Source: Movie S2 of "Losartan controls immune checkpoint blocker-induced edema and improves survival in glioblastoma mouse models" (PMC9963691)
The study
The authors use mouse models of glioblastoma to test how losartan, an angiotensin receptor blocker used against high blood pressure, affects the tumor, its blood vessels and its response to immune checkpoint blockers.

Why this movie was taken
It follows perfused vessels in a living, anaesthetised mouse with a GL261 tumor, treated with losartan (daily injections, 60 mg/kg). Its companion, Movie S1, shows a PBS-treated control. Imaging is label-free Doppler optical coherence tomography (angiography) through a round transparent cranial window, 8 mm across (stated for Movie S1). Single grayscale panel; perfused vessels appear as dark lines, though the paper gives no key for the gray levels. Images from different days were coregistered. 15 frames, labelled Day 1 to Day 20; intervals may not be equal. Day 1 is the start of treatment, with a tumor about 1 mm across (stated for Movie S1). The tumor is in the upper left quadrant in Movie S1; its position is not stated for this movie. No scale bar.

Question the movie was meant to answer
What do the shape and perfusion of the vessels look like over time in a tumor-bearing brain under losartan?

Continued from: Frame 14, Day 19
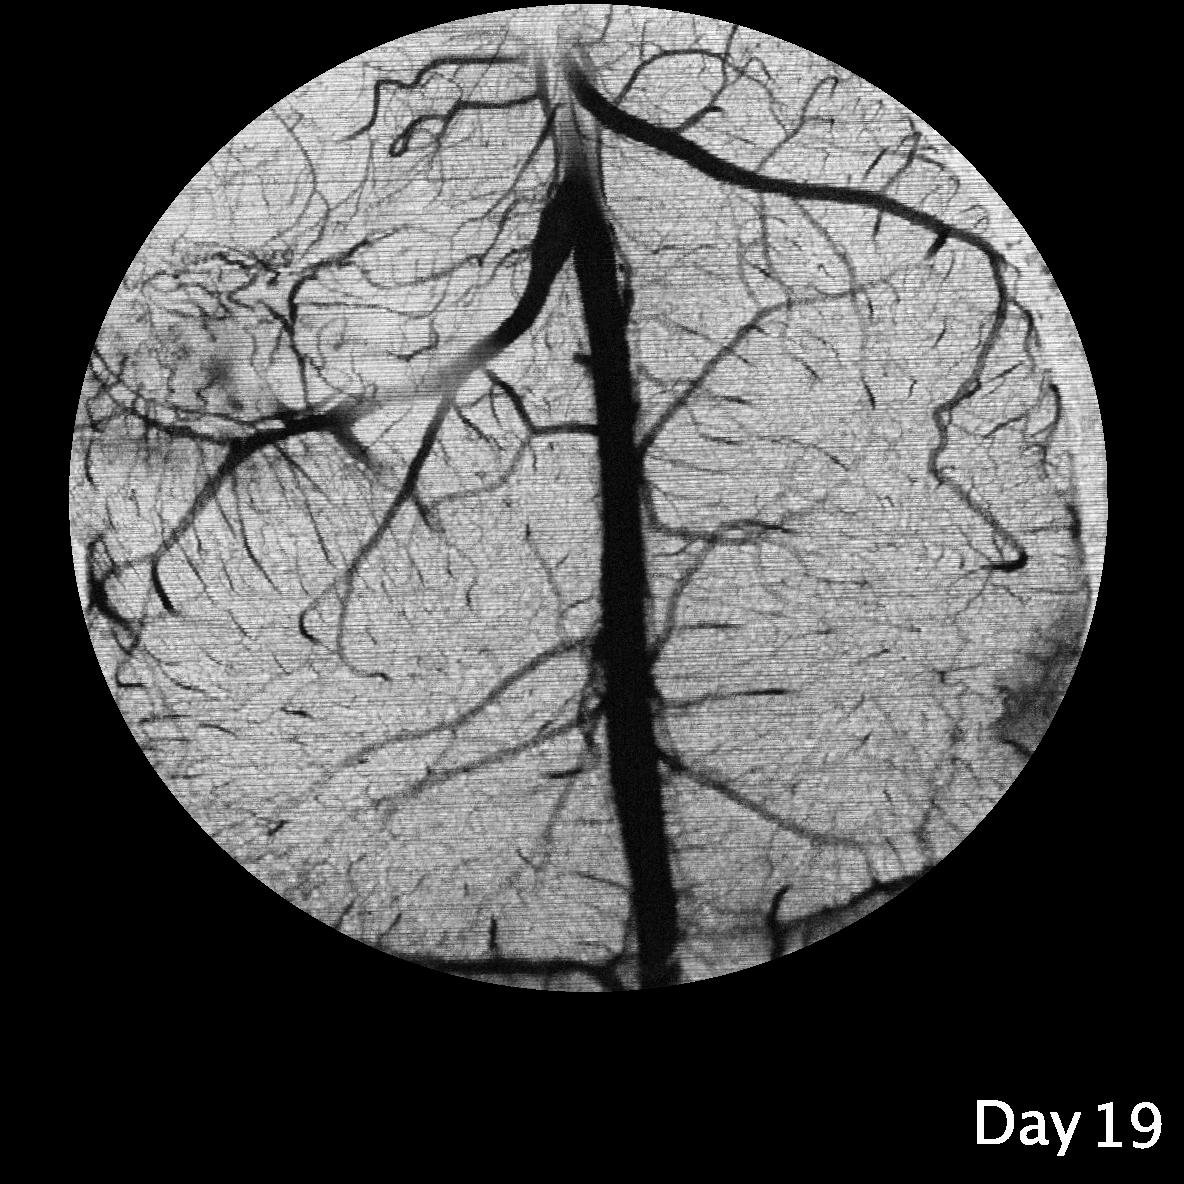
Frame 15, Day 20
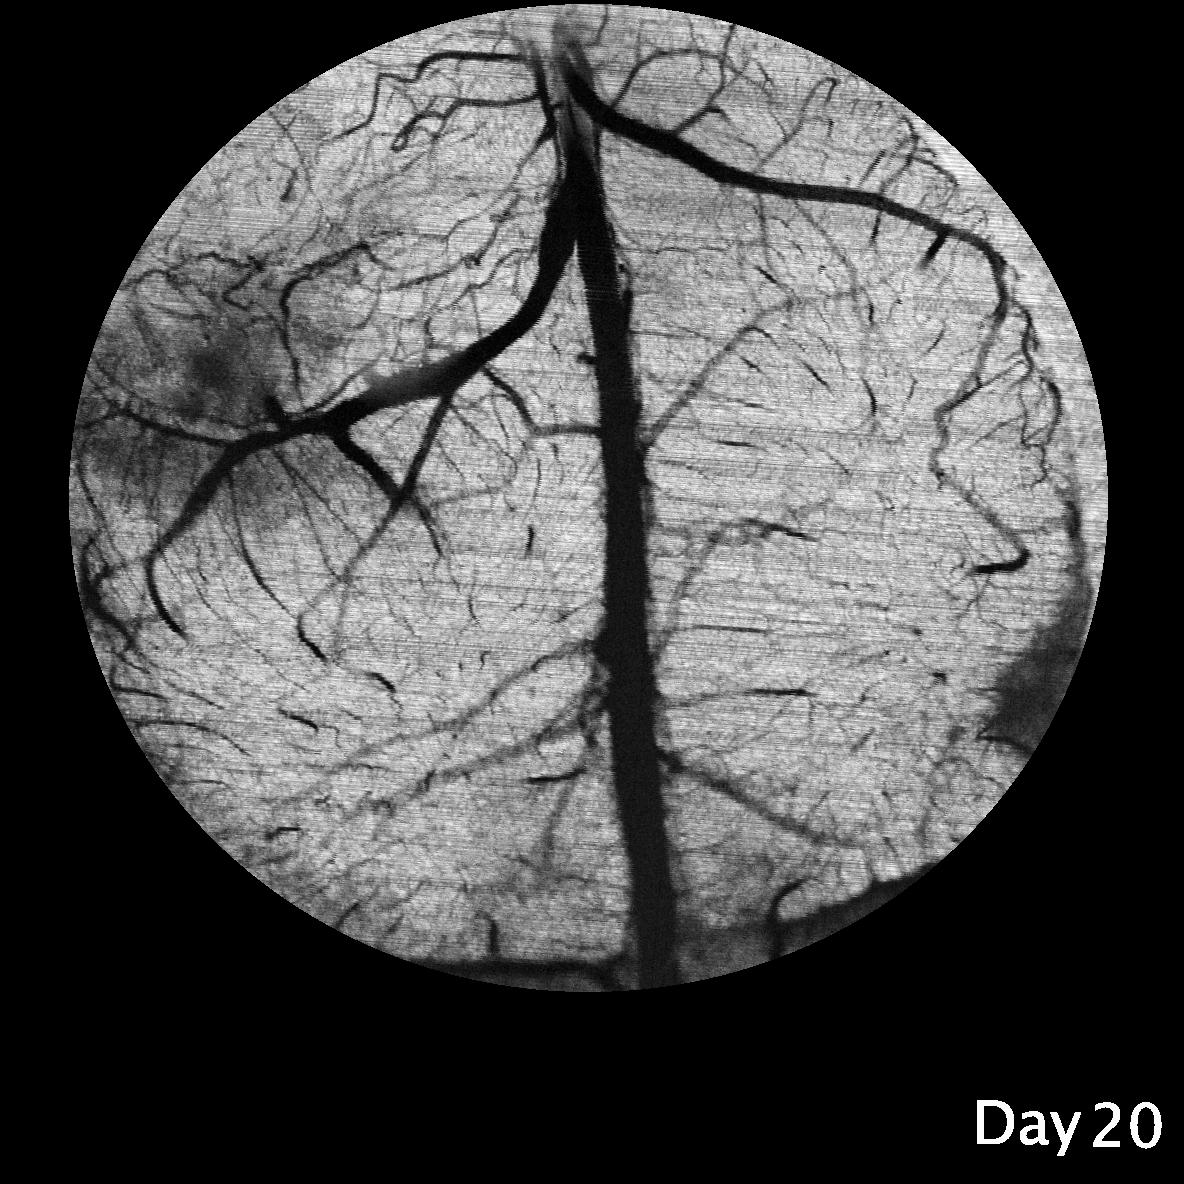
The main vein beside the tumor still has an open channel on Day 20. The stretch that was pale and narrow now carries strong signal at nearly full width, with only its rostral margin still faint. My Day 19 suggestion of partial compression is therefore weakened. The rostral sinus darkens too, which favours a shared change in depth or beam angle, though flow could also have recovered.

The caudal branch now clearly joins the neighbouring tributary, closing a loop with the vein. That restores the Day 18 connection as a probable collateral, although it is evidently not the only route.

Dense coils along the bed's rostral edge are harder to detect, while larger winding branches persist and a thick outlet stump reappears. A diffuse haze has deepened over the bed. Tissue swelling, leakage or altered depth could contribute, and none proves pruning.

After 20 days of losartan, major drainage persists around a distorted tumor bed; the drug's contribution requires comparison with the control.

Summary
Surface veins drain the cortex into the midline sinus, and Doppler OCT detects only vessels with enough flow. On Day 1 the tree is orderly, with smooth veins and fine branches. By Day 6 a tangle of twisting perfused vessels occupies the rostral cortex beside one large vein, draining through a thick stump; this is probably the tumor bed, fed by angiogenesis and remodelling. It fills a wider area by Day 11 and forms distinct coils by Day 14. The vein bows caudally from Day 6 and keeps moving until about Day 18, by more than its own width in total, while the caudal cortex barely moves; tumor growth probably pushes it. Its stretch beside the bed pales on Day 8 and again from Day 12, is faintest on Day 19 and largely dark on Day 20, so it was probably never fully closed. A caudal branch, first a bud on Day 6, links it to the neighbouring tributary by Day 20. Capillaries elsewhere fade and return with image quality, so lasting loss is not shown.

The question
The movie answers this partly. Under losartan, the major veins remain traceable through Day 20, and fine perfused vessels persist in and around the tumor bed (Days 11 and 14 show this best). The bed still becomes tortuous, and the adjacent vein is displaced and intermittently weak (Days 14, 19, 20). Fewer fine coils are detectable on Day 20, but a haze overlies them, so this could be reduced flow, altered depth or pruning. In the PBS movie, labelled Days 5–14, the large vein beside the tumor fades from its lateral end from Day 8, and only a diffuse remnant near the midline is left by Day 14, while coarse, twisted vessels spread over most of the rostral hemisphere. At the same day, the losartan mouse has a smaller disordered bed and a vein pale along only one stretch. This fits better-kept drainage under losartan, but one mouse per group, with different tumor and vein positions, cannot show that the drug caused it. In both movies, fading could mean lost flow or a vein buried under tumor.

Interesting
1. A venous bypass may form. The caudal branch is a bud on Day 6, thick on Day 11, nearly connected on Day 18 and a closed loop by Day 20. It starts before the vein first pales on Day 8, so it is not simply a response to that paling. It could be an enlarging collateral that relieves tumor outflow. Confidence is moderate; phase-resolved Doppler or two-photon red-cell tracking would give flow direction and speed.

2. The vein's paling may be partly burial. From Day 12, superficial vessels stay dark where they cross in front of it, and on Days 11 and 20, when the vein is dark, a haze covers the bed. Greater depth could explain both, as could changing flow. Confidence is moderate; depth-resolved OCT of the vein's lumen would separate them.

3. Vessels outside the tangle remodel too. A branch running to the rostral midline becomes darker and sharply bent by Days 9–14 without clear widening, and fine vessels caudal to the vein become long and swept by Days 18–20. Both could record tissue stretch or altered flow. Confidence is low to moderate; volumetric deformation mapping, with endothelial proliferation labelling, could separate these.

